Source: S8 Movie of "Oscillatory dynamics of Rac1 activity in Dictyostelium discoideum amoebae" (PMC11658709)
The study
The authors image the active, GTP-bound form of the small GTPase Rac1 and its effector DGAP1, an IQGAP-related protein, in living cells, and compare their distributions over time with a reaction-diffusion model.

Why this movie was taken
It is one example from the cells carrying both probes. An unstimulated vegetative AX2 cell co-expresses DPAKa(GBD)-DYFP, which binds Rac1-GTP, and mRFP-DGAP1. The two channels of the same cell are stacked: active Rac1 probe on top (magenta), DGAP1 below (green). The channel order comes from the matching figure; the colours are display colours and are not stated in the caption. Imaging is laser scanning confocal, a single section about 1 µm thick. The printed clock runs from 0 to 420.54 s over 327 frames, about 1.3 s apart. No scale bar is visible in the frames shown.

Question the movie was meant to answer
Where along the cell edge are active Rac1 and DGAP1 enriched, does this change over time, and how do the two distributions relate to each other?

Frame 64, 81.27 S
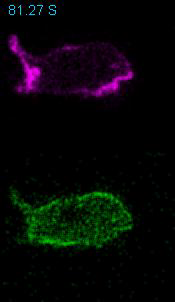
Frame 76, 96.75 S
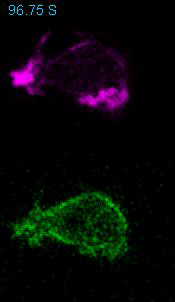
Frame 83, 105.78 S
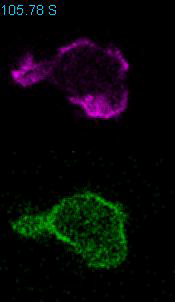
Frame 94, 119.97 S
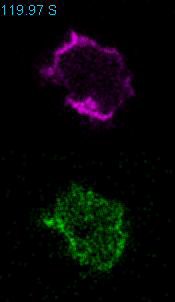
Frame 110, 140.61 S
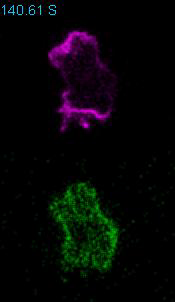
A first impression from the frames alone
Weak, smooth Rac1-GTP patches repeatedly mark a quiet flank well before it becomes an active front. Seen: on four occasions a dim, thin, non-protruding strip of probe lies on a flank for tens of seconds before part of that flank becomes a bright, jagged or protruding zone. The upper-flank patch is weak at 71-97 s and a front by 120-131 s. Weak probe on the flank at 215-227 s becomes a sharp band by 239 s. The strip on the DGAP1 flank at 276-290 s, after a dip, is followed by a zone on its lower part by 312-322 s. Weak signal at 322-335 s becomes part of a front by 348-360 s. DGAP1 shares the cortex in at least the first and third cases. Inference: this could be a distinct, metastable low-Rac1 state in which DGAP1 holds positive feedback below threshold until it is released. Every activation must pass through weak signal, so the long dwell is the point of interest. Weak probe on the underside at 374-420 s did not become a front, so the state is not sufficient.

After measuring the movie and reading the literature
Weak Rac1 patches: mostly edges of moving fronts
Faint patches of active Rac1 do appear on quiet flanks of one amoeba, but three of the four reported are fronts spreading, closing or fading, and none of ten separate patches lasted longer than about 15 seconds, so a long-lived waiting state held back by DGAP1 is not supported and its cause was not tested.

No perturbation, z-stack or focus test was available, so what causes the weak strips is untested. What follows is one cell, with five other movies for comparison.

The strips are in the pixels, but only one of the four is a new, isolated patch. It appears at 71-79 s, sinks to background at 86-90 s, and returns at 94-98 s to become the upper front: two pulses, not one dwell. The second is a smooth rise between two fronts, the third a residue of a front bright at 263-271 s, the fourth a closing gap. Of ten weak patches separate from any front, none exceeded 15 s; six of nine with a known past had been a front within 15 s.

Main-movie intensity has two modes and no middle peak, though mixture fits prefer three or four components. Weak edge forecasts activation over 10 s (0.46 against 0.09) in this movie and in five of five others, but by 45 s the gap here is small (0.78 against 0.68). It remains larger in S4, S7 and S9.

Several measurements go the reader's way. All three new patches became fronts within 20 s, two at one site. Residence and short-range activation exceed matched surrogates. Upward passage equals downward at the main threshold but has a slightly longer median at three others. The residence excess recurs only in S7, and upward passage is slower only there. A mild slowing is therefore possible; a state lasting tens of seconds is not shown.

DGAP1 falls in graded fashion as probe rises. At isolated weak edge it is 0.97 of the edge median, against 1.44 on isolated quiet edge. Nine of ten patches are below 1.44, but six of ten are above the median: DGAP1 is reduced, not gone, so the reader's 'shares the cortex' is partly right. In case 1 it drops from 135-154 at 63 s to 74-86 at 79 s as the patch forms. The gradient repeats in S7 and S9, not S10. Whether DGAP1 restrains Rac1 there is untested; the source reports that double knock-outs lacking DGAP1 and GAPA still oscillate and rotate.

The source calls this cell an oscillating dipole and shows the case 1 flank without comment; it describes Rac1 moving along the membrane during transfer. Threshold behaviour is known for Ras in this organism, and Rac1 rising before protrusion in mammalian cells. Left over is one failed-then-successful nucleation at one site.

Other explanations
Metastable low-Rac1 state held by DGAP1 (about 8%). For: case 1, residence excess, slower upward medians at three thresholds, and DGAP1 only reduced, not absent (6 of 10 separate patches are above the edge median; range 0.79-1.56). Against: no patch over 15 s, DGAP1 below the isolated-quiet-edge value of 1.44 in 9 of 10, and the source reports oscillations and rotations without DGAP1 and GAPA. That knock-out does not test dwell.
Failed-then-successful nucleation in an excitable cortex (about 30% for case 1 only; can coexist with the best explanation). For: same site twice. Against: one event.
Sloping membrane or focus (about 10% as main cause). For: one confocal plane. Against: in case 1 DGAP1 falls while probe rises (inference, not a focus test).
Contour-mapping drift (about 5%): cases are visible in raw frames.

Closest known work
PMC11658709 (source, opened): nearest; same cell, domain movement and anti-correlation; no weak-patch analysis.
PMC6432713 (opened, passages): nearest other; Dictyostelium Ras-GTP excitability with threshold, basal level and noise-assisted crossing; Ras/PIP3, not Rac1/DGAP1.
PMC8942371 (opened, passages): mammalian Rac1-GTP rises about 40 s before protrusion onset; different cells, no DGAP1.
PMC7380942 and PMC7465517: search abstracts only.
Left as new: one repeat nucleation of Rac1 at one site, with DGAP1 measured.

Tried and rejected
Otsu segmentation of single-probe movies caught only bright domains; replaced by a low threshold with closing. Time in band before onset reaches 126 s, but includes earlier high periods, so its tail is not dwell. The fall of DGAP1 before the probe rise (1.22 at −19 s, 1.13 at −12 s, probe about 0.2) and its small lead in cross-correlation are not claimed: onsets were chosen by a low-probe rule and the peak is flat (S7 peak at −16 s). These would fit DGAP1 release before activation. Literal time-shuffle was replaced by spectrum- and histogram-matched surrogates, which break up coherent wave edges.

